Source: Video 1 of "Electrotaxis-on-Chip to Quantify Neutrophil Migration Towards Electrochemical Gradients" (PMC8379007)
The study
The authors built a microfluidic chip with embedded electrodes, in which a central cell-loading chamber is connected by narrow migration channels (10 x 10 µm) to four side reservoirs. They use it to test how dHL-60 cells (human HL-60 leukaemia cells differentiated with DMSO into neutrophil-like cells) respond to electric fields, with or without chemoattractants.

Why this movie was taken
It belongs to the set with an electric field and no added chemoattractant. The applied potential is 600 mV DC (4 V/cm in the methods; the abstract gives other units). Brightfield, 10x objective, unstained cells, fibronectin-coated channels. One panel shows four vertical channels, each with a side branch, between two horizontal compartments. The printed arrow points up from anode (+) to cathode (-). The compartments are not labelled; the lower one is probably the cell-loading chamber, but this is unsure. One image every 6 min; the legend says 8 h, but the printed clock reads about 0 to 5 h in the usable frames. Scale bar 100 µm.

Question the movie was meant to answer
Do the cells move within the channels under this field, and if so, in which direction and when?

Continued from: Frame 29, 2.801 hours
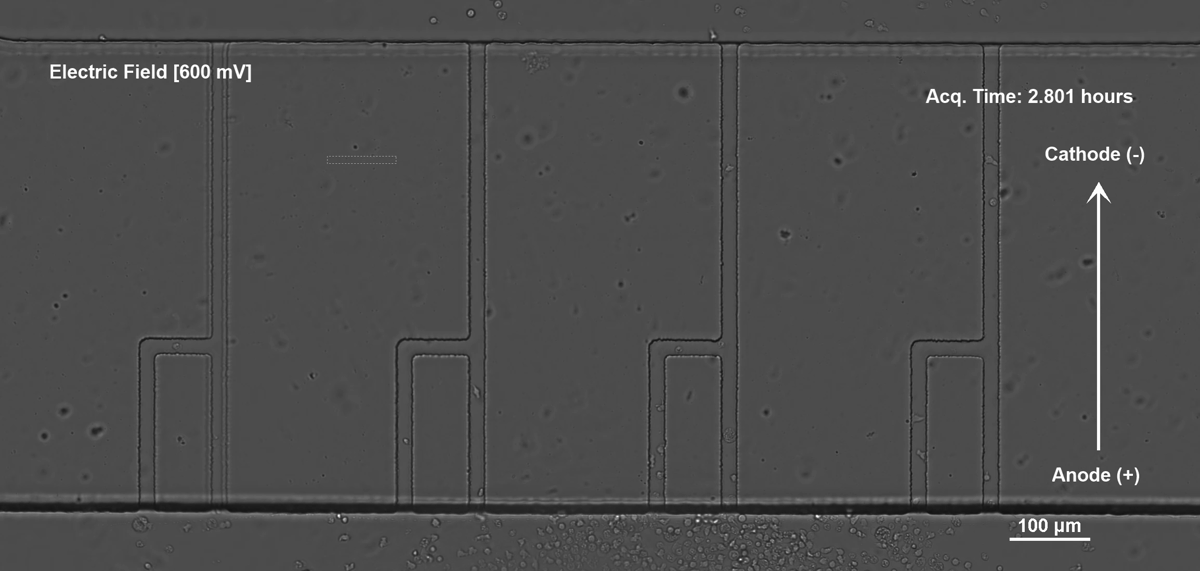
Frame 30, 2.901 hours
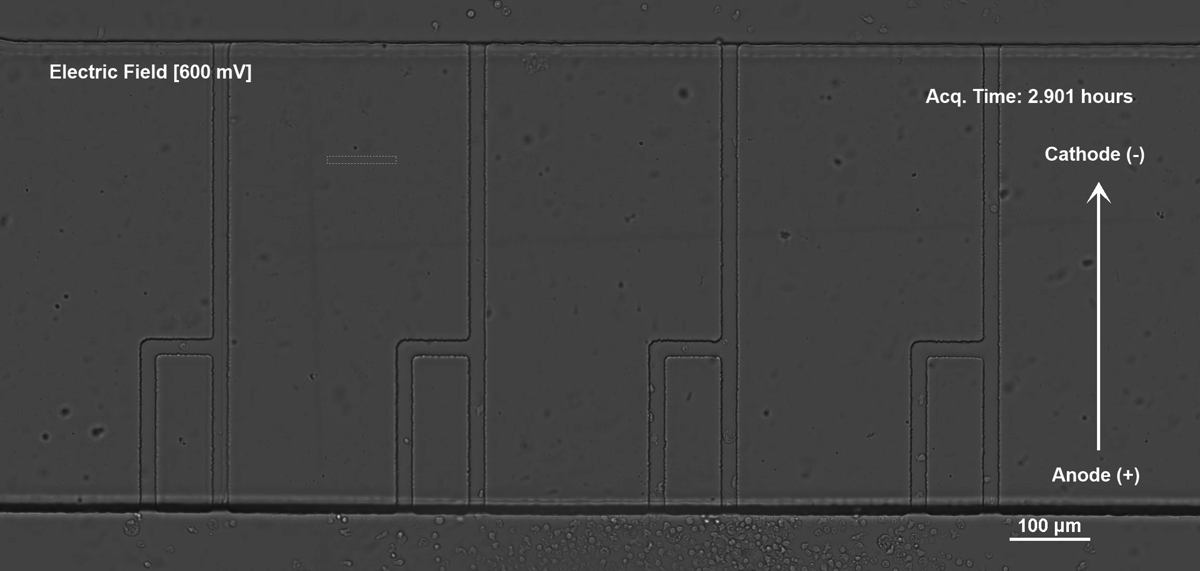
The two dHL-60 cells in the rightmost side branch keep separating, but only one is now travelling. The cell nearer the cathode crawls about 23 µm further cathode-ward, at roughly 4 µm/min, and changes from a pointed, wall-to-wall shape to a compact, lobed one, as if it has released wall contacts and drawn in its rear. Its neighbour moves only about 4 µm anode-ward, loses its forked outline and rounds against the inner wall, probably because its actin-rich protrusions have retracted. Being unequal and opposite, these shifts fit cell-driven movement better than flow through the branch.

In the adjoining main channel, the small cell remains stalled. Bodies at both mouths persist. Past the junction, the irregular cell appears to have reversed: a thin, faint body lies on the wall beside the round cell, about 50 µm anode-ward of where it stood, and the round cell slips about 7 µm the same way as it arrives.

The second main channel's entrant also turns back, by about 23 µm, while the third unit's runner resumes cathode-ward by about 34 µm. Two reversals and one persistent run in the same six minutes show that the field is not setting a common front. Most anode-side cells remain outside.

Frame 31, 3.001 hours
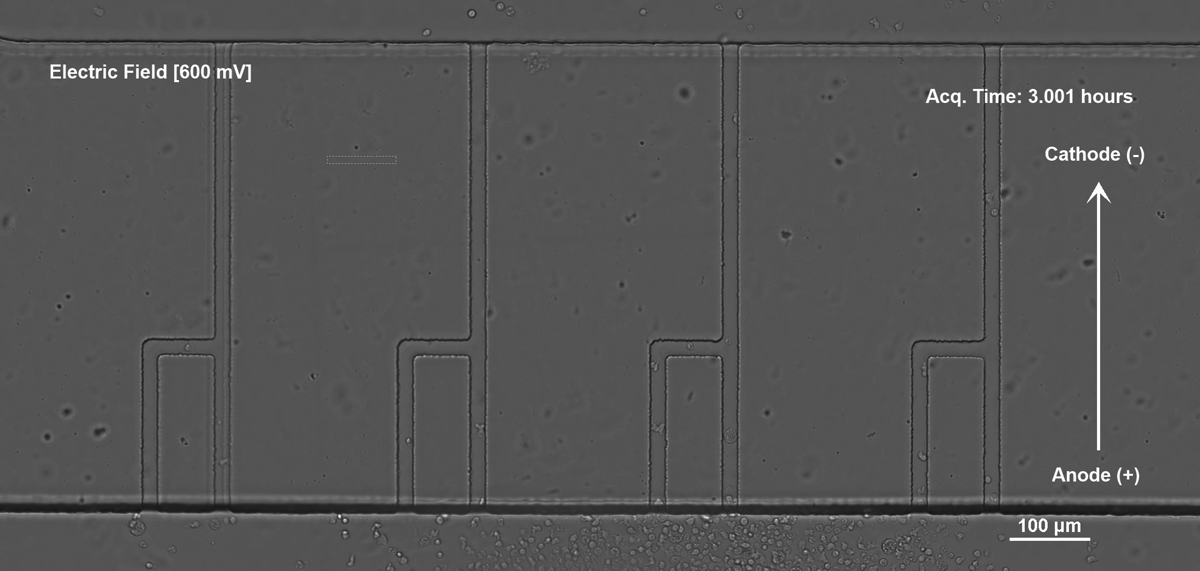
One dHL-60 cell in the rightmost side branch keeps crawling toward the cathode, now as a directed run over three consecutive intervals if it is the same cell. It advances about 35 µm, close to the bend, at roughly 6 µm/min, faster than before. It now lies elongated and lobed along the inner wall, which fits renewed actin-driven protrusion after the rear retraction suggested last time. Its anode-side neighbour barely moves, so flow through the branch is an unlikely cause.

Past the junction, the irregular cell pauses on the wall beside the round cell, now spread and clearly resolved, so its reversal has stopped there. The round cell shifts only about 4 µm.

In the second main channel, the entrant continues anode-ward by about 20 µm and forks, probably with competing protrusions. In the third, the runner moves a further 28 µm or so cathode-ward. A new body is also visible inside the first main channel. Most anode-side cells remain outside, so two persistent cathode-ward runs are not yet population electrotaxis.

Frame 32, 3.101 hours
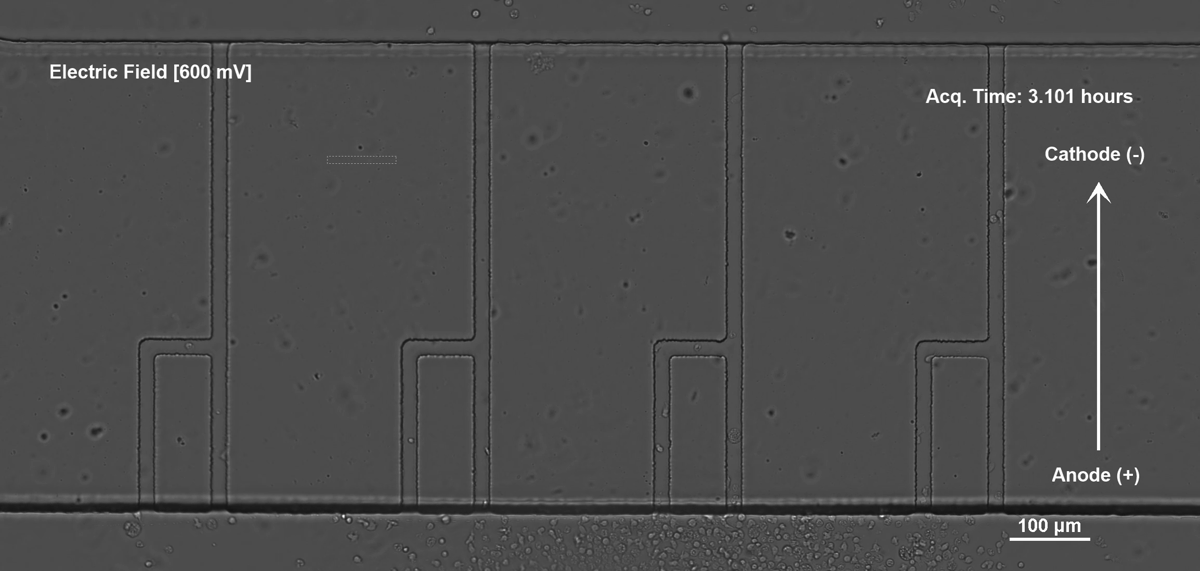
Several dHL-60 cells in the rightmost unit now move cathode-ward together, though the one making the sustained run slows as it meets the bend. This cell advances only about 13 µm, at roughly 2 µm/min, and changes from elongated and lobed to a compact body hugging the inner corner. It has probably drawn in its rear and is reorienting its actin-rich front around the turn, though it has not yet entered the cross-arm. Its former neighbour, which had rounded up, now stretches along the opposite wall about 24 µm nearer the cathode, and the long-stalled cell in the main channel flattens and shifts about 15 µm the same way. Both have probably rebuilt a front.

Past the junction the polarity is opposite: the irregular cell ends its pause by crossing to the other wall and crawling 20-25 µm anode-ward, until it lies against the round cell. The round cell shifts about 8 µm the same way, undeformed. It has again moved as a neighbour arrived, which strengthens the case for pushing or brief adhesion, although local flow is not excluded.

The third unit's runner nears the cathode end, while the second unit's entrant keeps retreating anode-ward. Most anode-side cells remain outside, so the field still imposes no common direction.

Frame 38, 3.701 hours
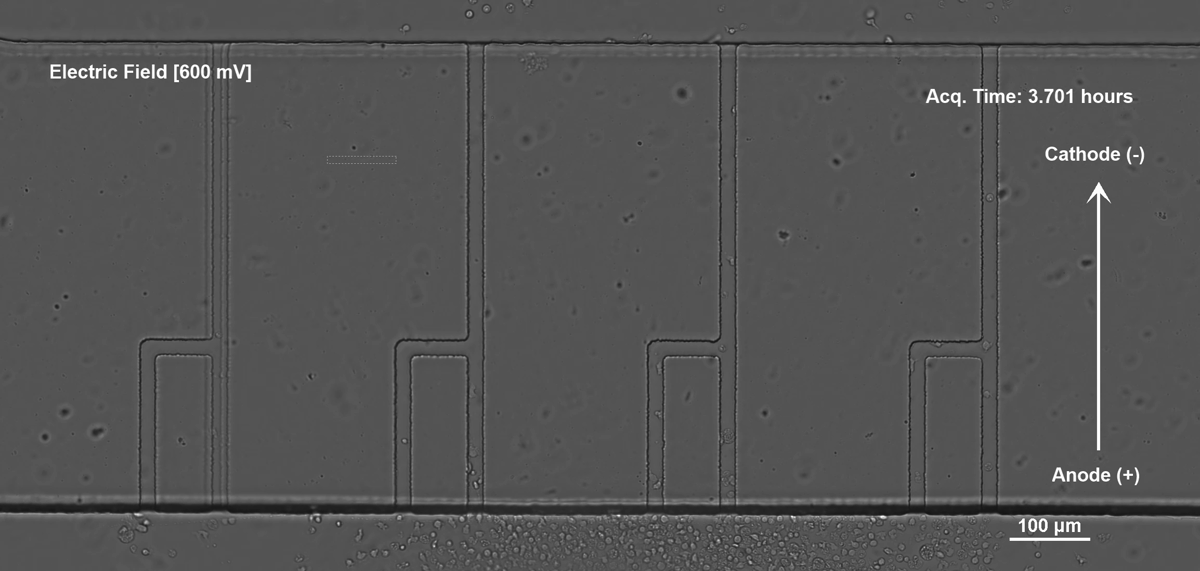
Long directed runs now go both ways, so individual dHL-60 cells can hold a polarity for half an hour or more with or against the expected bias. In the rightmost main channel, the irregular cell squeezes past the round one and crawls to the junction, about 165 µm anode-ward at roughly 3-7 µm/min, with the elongation and shortening expected of protrusion and rear contraction. In the same unit two cells run the other way: the one on the side branch's outer wall climbs about 100 µm to the bend by 3.5 h, where it joins the earlier runner, which had entered the cross-arm and turned back; the formerly stalled main-channel cell climbs about 85 µm. One branch cell then occupies the cross-arm and the other the outer wall.

The round cell first shifts slightly anode-ward, then creeps cathode-ward by about 35 µm, undeformed and alone. Rounded bodies that have entered this main channel move the same way at the same rate, about 1 µm/min, so slow flow or electroosmosis probably carries them all; crawlers are several times faster.

The third unit's long runner swings back and forth near the cathode end, and a second cell passes that junction cathode-ward. In the first main channel a deforming cell advances about 65 µm in the last 24 min. Several bodies, probably new entrants, line the second main channel near its mouth. Most anode-side cells remain outside.

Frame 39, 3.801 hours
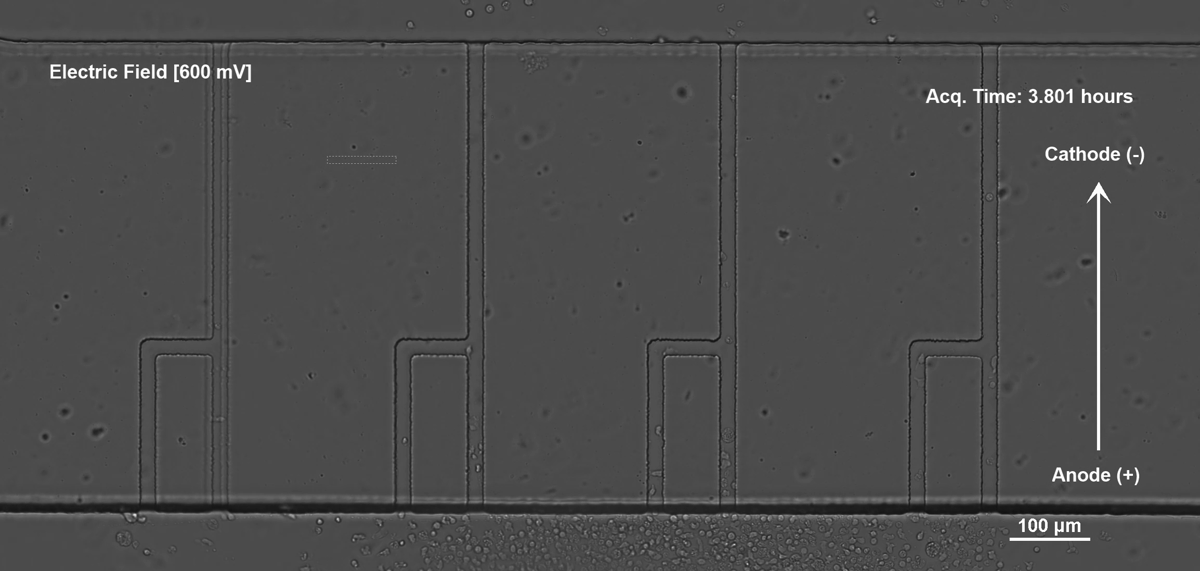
Three dHL-60 cells around the rightmost junction move anode-ward together, while cells in other units move the opposite way. The cell that ended the long anode-ward run continues past the junction for about 23 µm (roughly 4 µm/min) and changes from compact to stretched along the outer wall, keeping the same polarity. The cross-arm cell turns back about 25-30 µm to the inner corner of the bend, and its neighbour in the branch descends about 20 µm and becomes forked across the passage, probably bearing competing actin-rich protrusions.

Flow cannot explain this shared direction: a small round body in the main channel below shifts about 11 µm cathode-ward, and a faint rounded one nearer the mouth continues its slow cathode-ward drift. The round cell beyond the junction has stopped, probably because it has stuck to the channel, so its stillness no longer reports on flow.

In the second main channel, a cell that lay below the junction is probably the one now at its inner corner, about 50 µm nearer the cathode, and the deforming cell in the first main channel advances about 15 µm. Cathode-ward crawling is therefore more common outside the rightmost unit, but most anode-side cells remain outside.

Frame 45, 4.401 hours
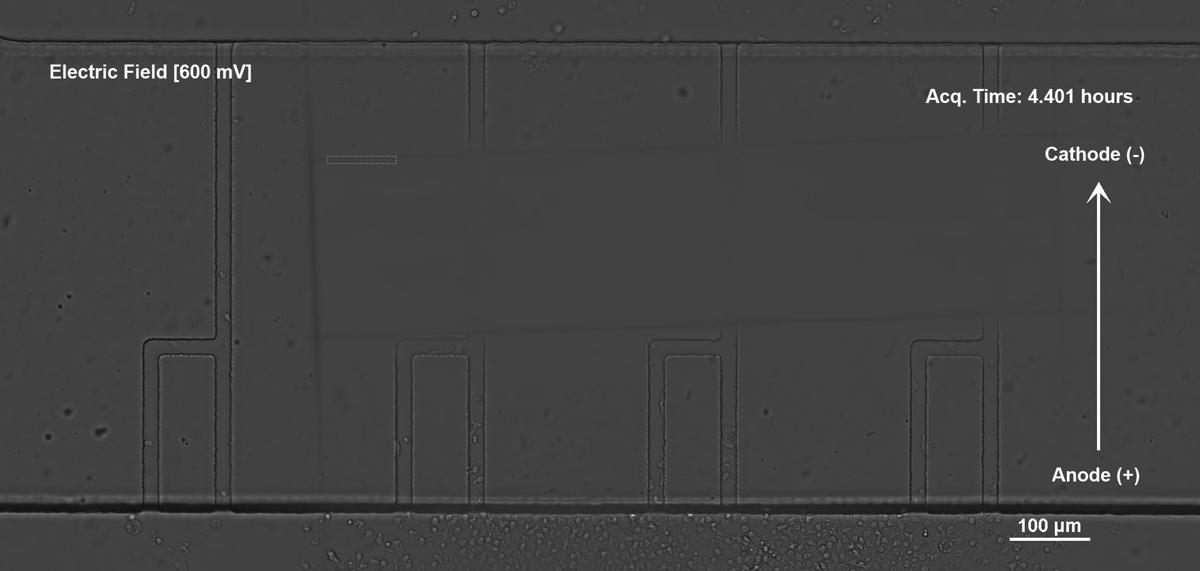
Strong runs in opposite directions continue in different units, so the field still does not set one front for all dHL-60 cells. If identity holds, the long-distance runner in the rightmost main channel descends about another 150 µm, nearly to the mouth, by 4.3 h, holding an anode-ward polarity for over an hour. It slows, then accelerates to roughly 7-10 µm/min, shifting between lobed and stretched shapes. It is no longer at the mouth now; it may have left or turned back.

Two other units show the reverse. In the second main channel, a cell passes the junction and climbs about 135 µm cathode-ward between 4.0 and 4.3 h, at roughly 6 µm/min, and in the first a deforming cell climbs about 130 µm by 4.2 h. Both move far faster than the 1-2 µm/min drift of round bodies, which fits crawling.

In the rightmost side branch, two cells crowd into a branched mass until about 4.1 h, then separate along opposite walls. One, probably repolarised, crawls to the bend and into the cross-arm, cathode-ward; its neighbour follows more slowly, by about 25 µm. The round cell beyond the junction had not moved by 4.3 h; a blank image patch hides it now. Further bodies enter the lower channels, though most anode-side cells remain outside.

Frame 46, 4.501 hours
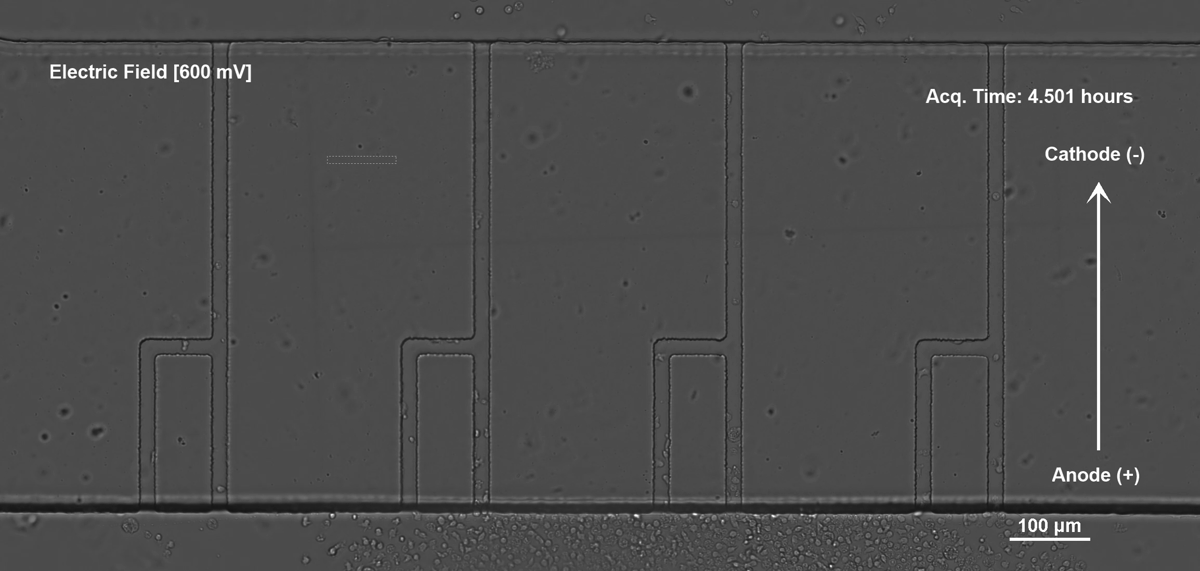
The dHL-60 cells in the rightmost main channel now all shift toward the cathode, but unequally, so crawling and passive drift are probably superimposed. A lobed cell near the anode-side mouth advances about 24 µm, at roughly 4 µm/min, while two smaller rounded bodies ahead move only about 8 and 5 µm, the slow rate they have kept for an hour. The leading mover is therefore probably crawling on actin-driven protrusions rather than being carried. It could be the long-distance runner after repolarising, or a new entrant.

In the side branch, the cell below the bend moves about 14 µm cathode-ward and becomes wedge-shaped, as if building a new front, while the cross-arm cell flattens against the wall and barely advances. Nearer the mouth, a rounded body drifts slightly cathode-ward, though crowding blurs other identities there.

With the blank patch gone, the round cell lies exactly where it was at 3.7 h, so it has probably stuck while other round bodies drift on. In the second main channel, the cell that passed the junction reappears about 95 µm nearer the cathode than at 4.3 h, averaging 8 µm/min, elongated and lobed. This is a strong cathode-ward run, but most anode-side cells remain outside.

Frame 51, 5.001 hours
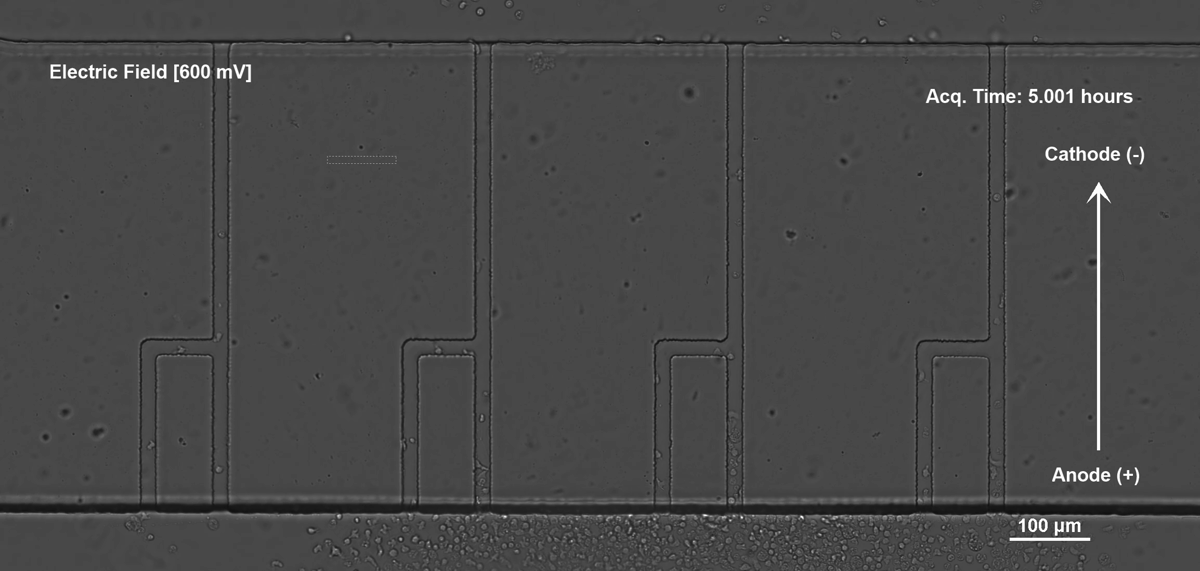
A dHL-60 cell in the second main channel completes the clearest cathode-ward run so far, crawling the remaining 200 µm to the cathode-side mouth by 5.0 h. If identity holds, it has come about 440 µm from below the junction since 4.0 h, at 6-7 µm/min, changing between lobed and stretched shapes. A second cell follows: it spreads into a wedge at the junction by 4.6 h and covers about 150 µm by 4.9 h, then barely advances. Both pass the side branch without turning in. In the rightmost unit, the cross-arm cell also reaches the main channel and continues about 50 µm beyond the junction with a small rounded cell. These speeds far exceed the drift of round bodies, so these cells are crawling.

Direction is still not uniform. In the second side branch, a wall-hugging cell crawls cathode-ward, probably around the bend, where two bodies share the cross-arm. A later cell on the same wall runs about 45 µm anode-ward in the last 6 min, stopping beside a round body that has stayed put throughout and is probably stuck.

Near the second and third main-channel mouths, cells crowd in branched or clustered masses, suggesting more entry than early on. Most anode-side cells remain outside, so cathode-ward runs are becoming more frequent and longer, without collective electrotaxis.

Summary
DHL-60 cells crawl by actin-driven protrusion and myosin-driven rear contraction, as known from other work. Here their repeated elongation, shortening and wall contact fit that mechanism, though no molecules are labelled. At 0 h most cells were round on the anode side and few occupied channels. By 0.6 h some crawled, at first anode-ward in the rightmost unit, while round, undeformed bodies in other units drifted cathode-ward at a steady 1-4 µm/min. From about 0.9 to 3.1 h, one probable cell ran from the third side branch nearly to the cathode end. In the rightmost unit cells reversed, met at the junction and parted; one then ran anode-ward from 3.1 to 4.3 h while two others climbed cathode-ward. Between 4.0 and 5.0 h a cell in the second main channel travelled about 440 µm to the cathode-side mouth. Crawling was mostly 3-7 µm/min, close to the mean of about 6.6 µm/min reported for dHL-60 cells in tapered channels with fMLP [PMC7804120]. By 5.0 h all four units held cells, including several beyond the junctions.

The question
The movie answers partly. Cells move within the channels from the first 0.6 h, in both directions. The longest tracks are cathode-ward (0.9-3.1 h and 4.0-5.0 h), but a sustained anode-ward run coexists (3.1-4.3 h), and cathode-ward runs and entry become more frequent after about 3.5 h. The file continues to 8.0 h, when still more cells fill the channels and lie beyond the junctions. This supports a net cathode-ward spread that is heterogeneous and delayed. It is not proof of electrotaxis: cells start on the anode side, so spreading from a crowded chamber goes the same way, and passive drift does too. In the paper's control with cells loaded on the cathode side, few cells were present, yet at least two ran anode-ward for roughly 550 and 300 µm. Identities across 6-min gaps also remain uncertain.

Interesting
First, cells accumulate beside the anode-side mouths, visibly from about 2.2 h and strongly by 3.7 and 5.0 h, and clusters form inside two main channels. Cathode-ward migration could pile them there; settling, flow or neutrophil-like signalling through LTB4 are alternatives. I am confident of the crowding, not its cause. Reversing the field, adding inert beads and blocking LTB4 receptors would separate these.

Second, individual cells hold an anode-ward or a cathode-ward front for an hour or more, while others oscillate. Internal polarity memory, or channel geometry, may outweigh the field. Confidence is moderate because identities are uncertain. Tracking labelled cells with a PI3K or Rac reporter, at shorter intervals and several field strengths, would test this.

Third, round bodies drift cathode-ward at different rates in different channels, and one in the rightmost main channel drifts, then sticks for over an hour. Slow pressure-driven flow or electroosmosis could carry them; I am confident of the drift, not its cause. Beads and a viability dye in the same channels, with field on, off and reversed, would give the baseline to subtract from every track.

